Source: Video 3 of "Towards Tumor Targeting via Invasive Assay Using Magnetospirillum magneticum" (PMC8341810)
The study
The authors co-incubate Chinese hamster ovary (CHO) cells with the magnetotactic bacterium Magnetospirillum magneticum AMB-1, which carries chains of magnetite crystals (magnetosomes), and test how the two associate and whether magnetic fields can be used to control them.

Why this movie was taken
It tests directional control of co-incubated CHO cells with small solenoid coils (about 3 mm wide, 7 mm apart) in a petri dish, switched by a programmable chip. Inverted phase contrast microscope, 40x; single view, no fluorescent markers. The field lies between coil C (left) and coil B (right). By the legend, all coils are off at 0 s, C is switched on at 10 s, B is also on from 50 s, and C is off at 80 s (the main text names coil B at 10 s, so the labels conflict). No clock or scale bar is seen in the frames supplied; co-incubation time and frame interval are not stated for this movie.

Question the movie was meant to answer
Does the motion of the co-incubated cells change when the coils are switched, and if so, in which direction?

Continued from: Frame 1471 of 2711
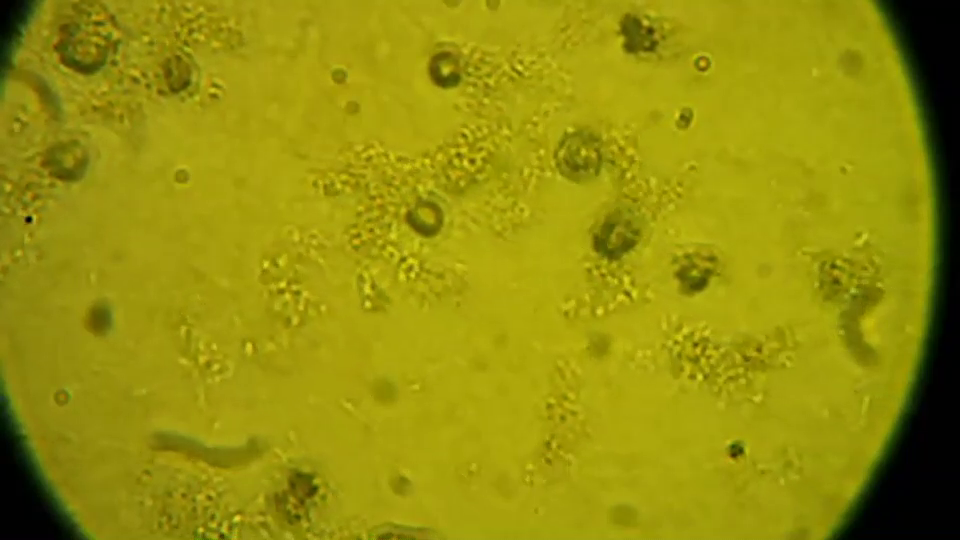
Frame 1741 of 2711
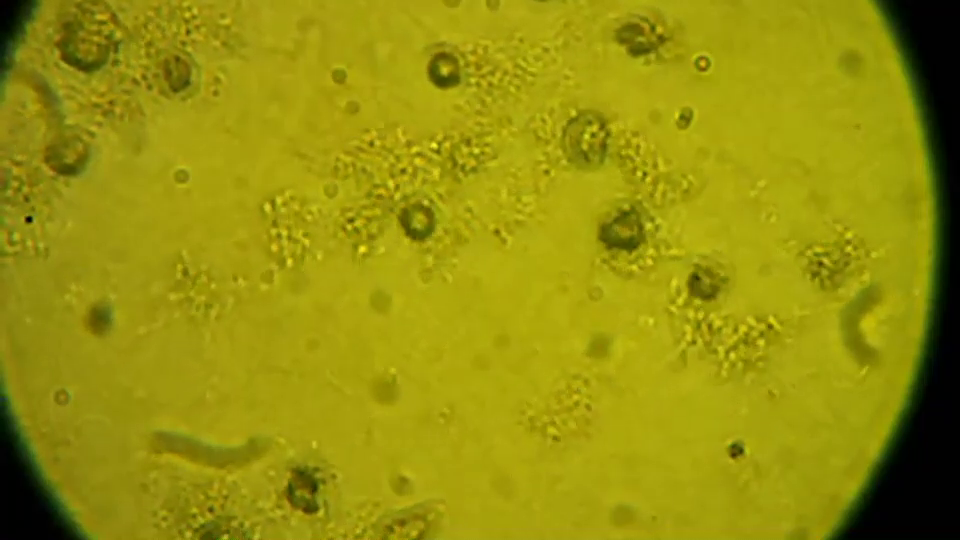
The drift of the loose CHO cells and granular bodies reverses here, from toward coil C to toward coil B, the first change in step with a switch. On even frame timing, B joins C about a second into this interval. Drift slows within a second or two of that, stops across the whole field about 3 s after it, and reaches a steady pace toward B after about 6 s. The granular cell right of centre follows this course and ends slightly past its starting point. Adherent cells near the C edge shift far less, so stage movement cannot produce the turn.

A pull by B on bacterial magnetite would start at the right moment and point the right way, so my earlier flow-only reading now looks less secure. But at this scale drag stops coasting almost at once, so a switched force should give a step in speed, not a turn spread over several seconds, unless the coil current ramps slowly. Convection from coil heating, or flow already turning, could do the same: many bodies also slide up the field, across the coil axis. Attached swimmers are a poor explanation, because free AMB-1 swims both ways along field lines (PMC11293504). The rounded cell above the centre merely stalls, and the supposedly attached lumpy cells shift slightly toward B late on, so their anchorage is looser than I assumed.

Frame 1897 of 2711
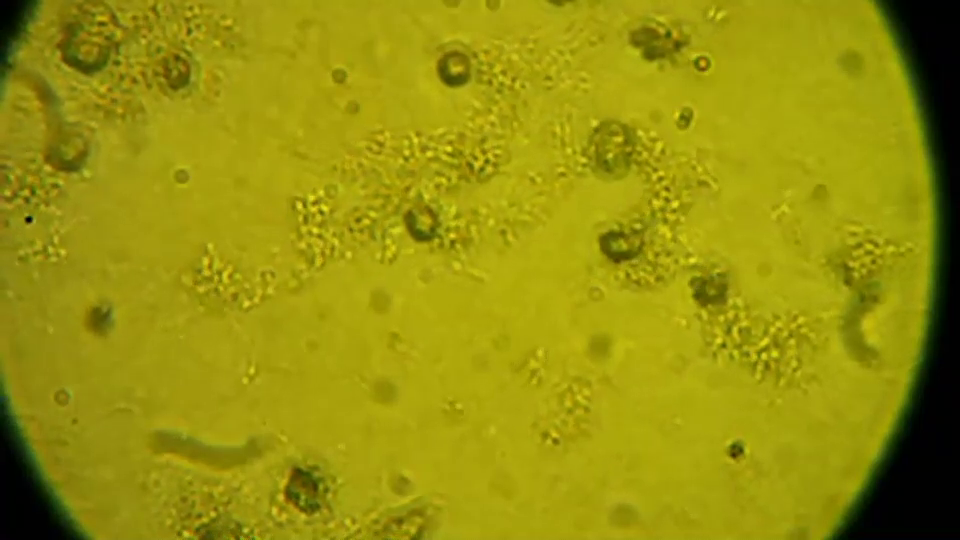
The loose CHO cells and granular patches keep travelling toward coil B, so the reversal is sustained. On even frame timing, both coils are on throughout. The granular cell right of centre advances about half its diameter at a nearly steady pace in about 5 s. If the coils pull equally, two opposed pulls should largely cancel near the midpoint, so a magnetic explanation needs B to dominate here. Flow, perhaps convection from coil heating, remains possible: the granular cell now drifts slightly down the field, while patches on the C side go farther and barely change height.

The heavily granular cells nearest C and the dark cell near the bottom hardly move, probably because they adhere. The right-of-centre lumpy cell slides down the field as granules shift to its B side, so it is held only loosely.

I earlier expected C's pull to be strongest in the cells nearest it, but this view is probably a small fraction of the 7 mm gap, so the gradient should vary little across it.

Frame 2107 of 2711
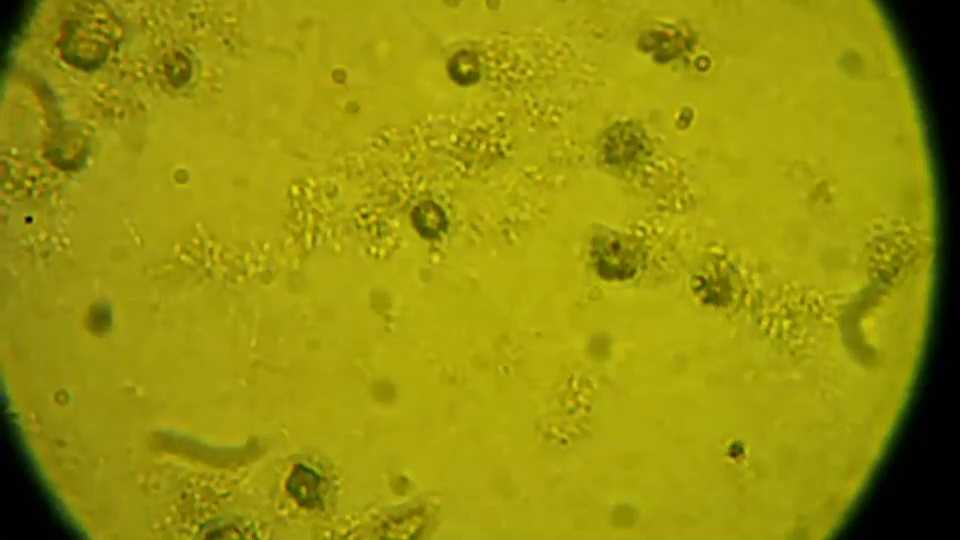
The loose CHO cells' drift toward coil B dies away and then weakly returns, while both coils should be on throughout on even frame timing. By about 66 to 68 s the field comes almost to a standstill along the coil axis, creeping only slightly up the field, before a slow drift toward B resumes. The granular cell right of centre therefore advances only about a fifth of its diameter in 7 s, and the rounded cells above and left of it creep similarly. Opposed pulls that nearly cancel could hold cells still, but they should not let them drift for about ten seconds first or restart without a switch. An unsteady current does both more easily.

Headings also diverge, which one pull along the coil axis cannot explain. Patches nearest B move toward it, the lower one also up the field, while the patch on the C side moves up the field and slightly toward C. The right-of-centre lumpy cell slips down the field against the drift, so sheared or circulating flow seems likelier.

The granular cell's smooth pale interior gives way to coarse dark granules, and both lumpy cells become fuller, granular discs. Because all three change gradually together, vertical movement or focus explains this better than bacterial uptake. A small round body on the lumpy neighbour's C side could be a bleb or an attached granule.

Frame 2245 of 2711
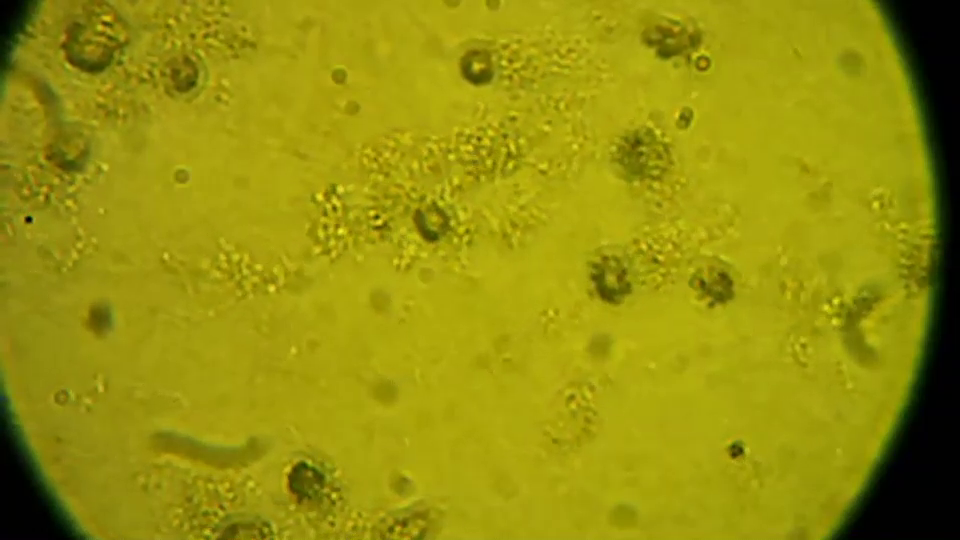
The loose CHO cells and granular patches drift toward coil B faster again, though on even timing both coils stay on, so no switch explains it. The granular cell right of centre advances by about a third of its diameter in under 5 s, and the patches on the C side go farther; two short gaps in the recording add a little to these distances. Those patches had been edging up the field and toward C; now they head toward B and down it. A constant magnetic pull would not change speed and heading like this, so an unsteady current is likelier. A magnetic contribution remains possible.

The rounded cell above the centre and the lumpy neighbour hardly move, consistent with attachment. The other lumpy cell slips down the field throughout. Its dark core separates from a pale cap that shrinks and then disappears across the second gap, probably because the cell rolls or overlapping material parts.

The granular patch on the neighbour's B side thins and breaks up as part of it moves on, suggesting weak cohesion, although defocus could contribute. No bacterium is resolved towing material.

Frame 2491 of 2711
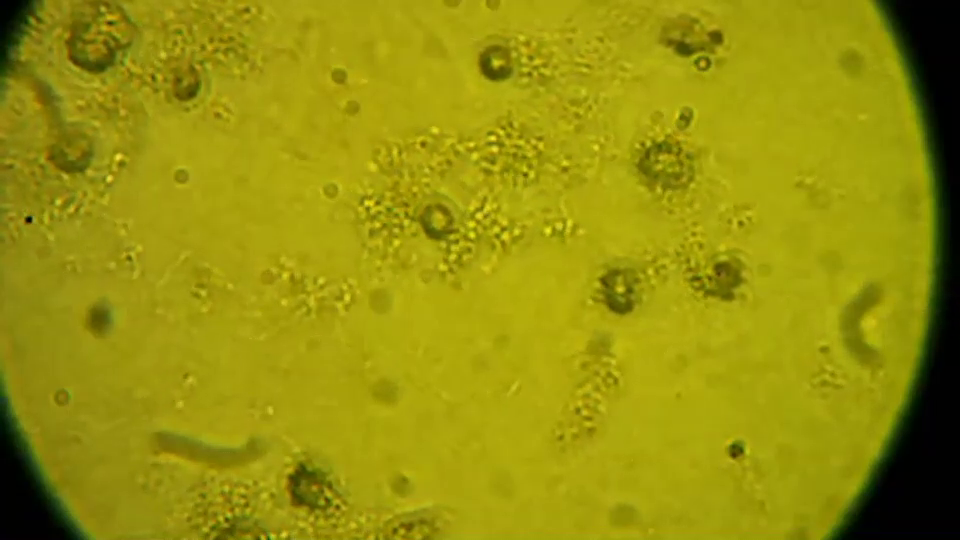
The loose CHO cells and granular patches keep drifting toward coil B, now also slightly down the field in places. On even frame timing, C switches off about two-thirds through, leaving B alone. Nothing changes in the next second and a half. The granular cell right of centre then advances more quickly toward B; the recording skips about a second there, which accounts for the apparent jump, but a real increase follows it. The right-of-centre lumpy cell, which had been sliding down the field, also shifts toward B. A stronger net pull from B would fit, but the delay does not suit a switched force, and comparable speed-ups came with no switch.

A bacterium-length rod below the centre drifts toward B and turns slowly from one tilt, through lying across the coil axis, to the opposite tilt. The turn begins before C's switch-off and never lines it up with the coils, so it behaves like a body tumbling in shear, not like a compass needle.

Speeds stay unequal: patches on the C side travel more than a cell diameter, while the ringed cell among them barely moves, suggesting attachment. This unevenness argues against stage drift alone.

The lower patch stretches into a strip and granules between the lumpy cells scatter, suiting shear of weakly bound material. No bacterium visibly tows a cell.

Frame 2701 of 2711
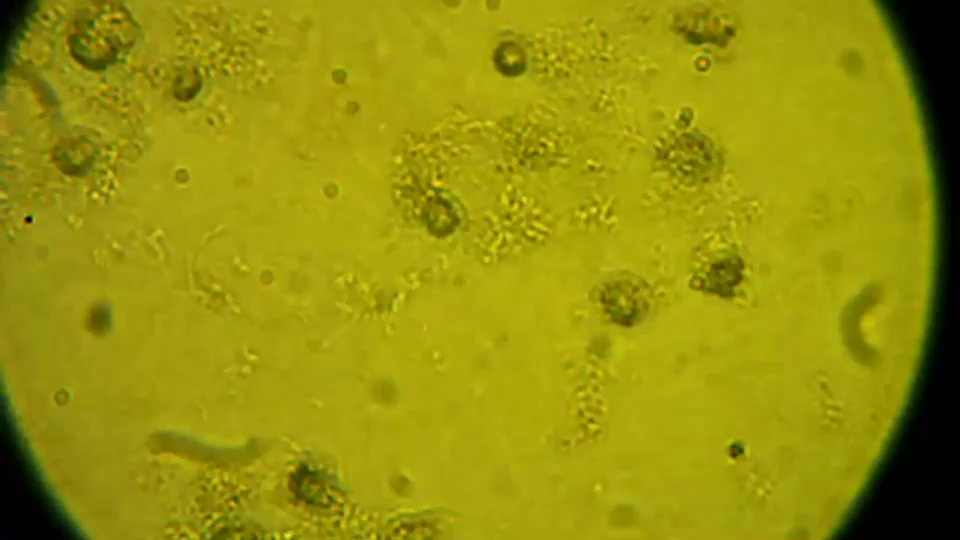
With C probably off and B alone for these last 7 s, the loose CHO cells and granular material continue toward coil B without a sustained speed-up. The granular cell right of centre moves fastest in the first couple of seconds, then slows, covering about a third to two-fifths of its diameter in all. Its increase after C's switch-off thus looks more like a passing fluctuation than a lasting release from C's pull.

Granules on the C side advance about a cell diameter, sliding past the ringed cell, which stays almost fixed. The patch nearest B instead moves down the field, and the right-of-centre lumpy cell slips that way too, so sheared flow acting on unequally attached bodies still fits best. That lumpy cell again becomes a fuller granular disc; because this look has come and gone, focus or rolling is likelier than uptake.

Overall, the reversal soon after B's expected start agrees with magnetic control, but early drift, the standstill and restart with both coils on, and speed changes without a switch leave convection or flow equally plausible. Repeated switching and magnetite-free controls would be needed.

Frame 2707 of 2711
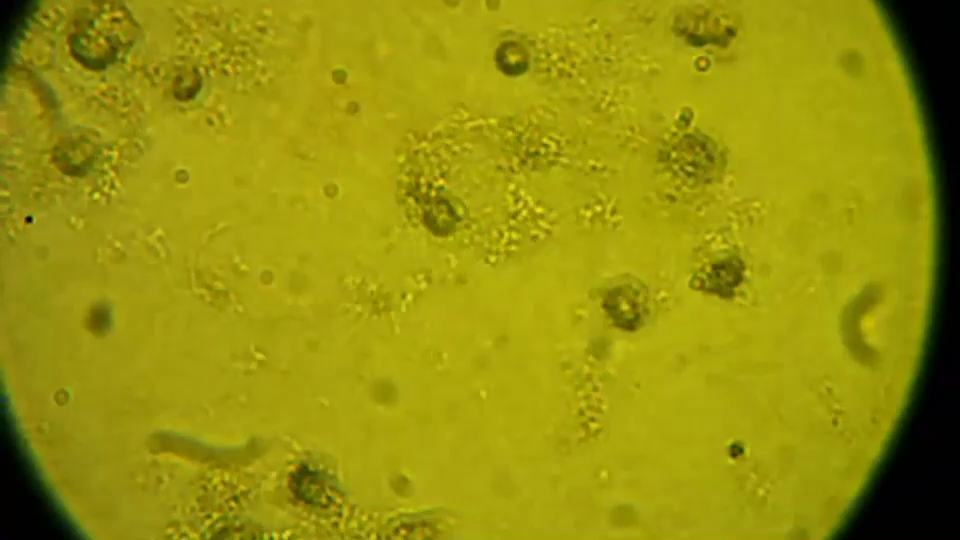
The loose CHO cells and granular patches appear to lurch toward coil B, but the recording probably skips most of a second here while their drift continues. B should already be on alone. The bodies step broadly in proportion to the drift they already had: loose granules below the centre on the C side travel farthest, the granular cell right of centre shifts less, and the ringed cell barely moves. The lower lumpy cell steps down the field, as it had been sliding. So neither a push of medium nor a jerk from the coil is needed, and any magnetic contribution lies hidden in the underlying drift.

That lumpy cell changes abruptly from a full granular disc to a dark core with a paler rim, too fast for uptake or remodelling. A second of rolling or focus change lost in the gap explains it, since this cell has gone back and forth between these looks before. The small body above the granular cell stays put as the cell shifts, so it is overlap rather than a bleb.

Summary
AMB-1 builds magnetite chains; a uniform field turns them, while a gradient pulls them. CHO cells lack such chains, so coils could steer them only through bound or internalised bacteria. Times assume 2711 frames spread evenly over about 90 s; they are approximate, because the recording seems to skip about a second at a dozen or more points, where every body steps along its own heading.

From 0 to 10 s, before any coil was on, loose CHO cells and granular patches already drifted toward coil C. With C on, from 10 to 50 s, they mostly continued that way with no clear jump, while poorly mobile cells lagged or took other headings. Drift slowed within a second or two of B joining C, stopped across the field at about 53 s, and ran steadily toward B by about 56 s (frames 1471–1741). It almost died away at 66 to 68 s and then resumed, with both coils on. After C went off at 80 s it rose briefly, late and without lasting effect.

Unequal speeds and headings suit medium flow acting on cells with different adhesion and height. A magnetic contribution remains possible. No bacterium was seen towing or entering a cell.

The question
The movie answers partly. Motion does change direction: loose cells go toward C until about 50 s, then toward B. The cell near the top edge and the granular cell right of centre lie farther toward B in frame 2707 than in frame 1897, and the turn itself falls within frames 1471–1741. That agrees with attraction to B. The authors' legend instead describes cells staying in the centre once both coils are on; here they stand still only for a few seconds, after drifting toward B.

The cause is not settled. Drift toward C preceded C's switching (frames 1–223), C-on gave no common response (223–547), and C-off gave no sustained one (2491–2701). The reversal began on time but took several seconds, occurred once, and depends on assumed timing and on coil labels that conflict in the paper.

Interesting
1. The CHO cell near the top edge keeps a granular patch on its B side in frames 547, 1255, 1897 and 2707, through the reversal. The patch may be tethered, perhaps bacteria or cell remnant, or merely share the flow. Confidence is low to moderate; fluorescent AMB-1, a membrane stain and gentle washing would test it.

2. Rods about two-fifths of a CHO cell long, the right size for AMB-1, drift toward C early (frames 1–91, 696–937) and toward B late (2301–2536), several times faster than most cells. They lie across or diagonal to the coil axis and turn slowly. In other work AMB-1 in a 4 mT field swims along the field lines, in both directions, at about 44 µm/s (PMC11293504). These rods are therefore probably passive tracers of flow: not magnetic AMB-1, or in too weak a field. I am confident of the motion, less of their identity; field measurements and labelled bacteria would settle it.

3. The right-of-centre lumpy cell slips down the field between frames 1897 and 2707 while loose neighbours move toward B. It may roll on weak, changing adhesions, or sit in a different flow layer. I am confident of the motion, less of the cause; tracer beads at several heights and adhesion imaging would help.

4. The reversal is spread over about 5 s, whereas viscous drag should let a switched magnetic force act almost at once. The later standstill and restart also match no switch. Coil heating could drive convection, but this is a guess. Synchronised coil current, temperature readings, and non-magnetic AMB-1 or beads would separate these.

